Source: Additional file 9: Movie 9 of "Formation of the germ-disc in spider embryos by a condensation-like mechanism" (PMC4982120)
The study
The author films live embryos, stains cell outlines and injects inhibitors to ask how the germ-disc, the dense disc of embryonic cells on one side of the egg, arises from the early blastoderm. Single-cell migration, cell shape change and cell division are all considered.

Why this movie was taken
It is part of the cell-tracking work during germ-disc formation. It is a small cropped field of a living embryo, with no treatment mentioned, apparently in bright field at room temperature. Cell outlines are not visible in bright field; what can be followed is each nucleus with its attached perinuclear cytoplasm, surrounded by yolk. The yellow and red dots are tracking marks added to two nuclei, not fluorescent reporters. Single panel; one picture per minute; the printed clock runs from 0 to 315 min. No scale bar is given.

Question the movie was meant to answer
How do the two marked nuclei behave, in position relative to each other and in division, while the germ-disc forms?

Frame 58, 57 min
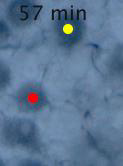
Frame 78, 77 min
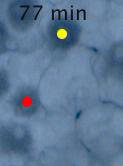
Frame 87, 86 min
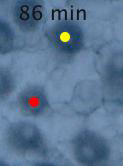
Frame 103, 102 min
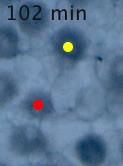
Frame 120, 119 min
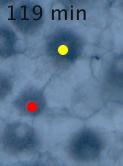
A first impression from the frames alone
The first lasting A-B approach coincides with an abrupt yolk rearrangement and the uncovering of an island. Seen: at 77 min a large rounded yolk body with dark rim segments occupies the site. By 81 min a diffuse island shows there, and by 86 min it is a dark ring around a pale nucleus. Dark lines have gone and a different rounded outline has appeared between A, B and that island. In the same few minutes B jumps toward A's side and the A-B gap, stalled for about 25 min, shortens by about 6% and does not reopen. Inference: local loss or sinking of yolk from the superficial layer could release a mechanical block and let cell surfaces shrink in a step; contraction could equally expel the yolk. The notes list both events but do not link them as possible cause and effect. A focus change could explain the changed outlines, but less easily the lasting step.

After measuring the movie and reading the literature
Yolk shift uncovers nucleus as patch contracts
In one living spider embryo, once in five hours, a rounded bulge (probably yolk) rearranged within minutes and uncovered a hidden nucleus just as the surrounding patch of tissue shrank by roughly a tenth, but eight of nine approaches of the two marked nuclei had no comparable event, so whether yolk released the movement is untested.

The test that would show cause - seeing yolk and membrane in depth over many events - cannot be run on this movie. What follows rests on one event in one embryo.

As the spider germ-disc forms, blastoderm cells shrink and shed yolk. The reader proposed that a yolk event at 77-91 min released a stalled approach of marked nuclei A and B.

The event is there. A rounded body with dark rim segments covers the lower right until 78 min. The rim fades at 79 and a dark island with a pale nucleus appears over 79-86. Neighbouring islands do not blur together, so focus alone fails. The A-B gap, 76.8 px over 50-82 min, settles at 69.5 px; a change-point fit starts the fall at 81.5 min (80-83), 1-4 min after the rim change.

The wording needs correcting. The gap had already fallen from 88 to 76 px by 48 min and held; this step is the first lasting fall below its starting value. B's 'jump' is mostly field-wide motion. An island, probably the same one, was visible until about 50 min and then covered.

The step belongs to a wider contraction. Triangle A-B-right island loses 10% of its area. With the rearranging region masked, the field still shows its strongest contraction of the movie. Yet A-right did not shorten, and two other distances partly reopened by 120-130 min, so part was reversible deformation or tilt.

Did yolk release it? Of 9 gap steps, 1 has a marked lower-right appearance change and 8 do not. Gap change follows area change (rho 0.48), not appearance change (rho -0.01). The covering at 50-58 min came with a flat gap, but my measure does not flag it, so slow yolk movements at other steps may be missed. A visible, rapid rearrangement is thus not required for a step; whether it helped in this one is untested. I favour one local condensation episode producing both; coincidence or tilt remain possible.

The paper reports shrinkage with yolk extrusion and a globule moving basally, and of Movie 9 only that nuclei approach without dividing. No figure I opened shows Movie 9. A fly study already describes a sheet held by yolk and later released. What is left as new is the minute-scale coincidence, once. No other movie could test it.

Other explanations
Release, yolk leaves first and frees contraction (about 0.12). For: rim change at 79 leads gap onset at 81.5 (80-83). Against: lead is 1-4 min and a rim line does not time force; 8 of 9 steps have no such event; over the movie gap change is unrelated to appearance change (rho -0.01) but related to area change (rho 0.48). These say a visible rearrangement is not required, not that it did nothing here. The residual measure is also limited: it finds 77-91 but does not flag the slower covering at 50-58 min (90th-93rd percentile, no peak above z = 2), so slow yolk movement at other steps could be missed.
Coincidence of a gap step with an independent yolk roll (about 0.23). For: 9 steps, 1 yolk event; the reverse covering at 50-58 came with a flat gap. Against: the largest contraction and the largest sustained appearance change of the movie fall in the same minutes.
Egg tilt or surface-slope change altering perspective and reflections (about 0.12). For: field shifts about 8 px in x and swings back near 120 min; some distances reopen. The dark lines may be contrast-inverted bright outlines, since islands are bright in Movies 7-8 (inference). Against: A-B does not reopen.
Focus change alone (about 0.03): other islands do not blur together.

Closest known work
Nearest: PMC4982120 (source; opened). Same species and process - shrinkage with yolk extrusion. Left as new: only minute-scale timing of one rearrangement with one patch contraction.
PMC6231767 (opened, passages): Megaselia serosa pauses while coupled to yolk, then is released; same release idea, but a spreading fly tissue, with knockdowns.
PMC7128004 (opened, passages): tarantula blastoderm contracts on to yolk; no such local event in passages read.
PMC7082966 (opened by keyword, no match) and PMC9574639 (one reference-list match): uninformative.
PMC4445457 and PMC5589913 (search abstracts only): pulsed, ratcheted contraction in Drosophila, without yolk.

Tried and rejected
Focus change, by per-island edge sharpness. Repeated frames, none. Rigid drift alone, because distances between islands change. Whole-field flow strain as a size estimate: inflated by the newly visible island; masked flow and landmarks give about -10%. Flow dips near 20 and 116 min: single-frame faults, median-filtered. General link of appearance change with gap change: rho -0.01, with the sensitivity limit that the 50-58 covering is not flagged. My earlier lead of 'about 4 min' was narrowed to 1-4 min by the change-point fit. Outline density in other movies: confounded by brightness and marks. Possible rounding of the uncovered island at 94-115 min: not pursued.

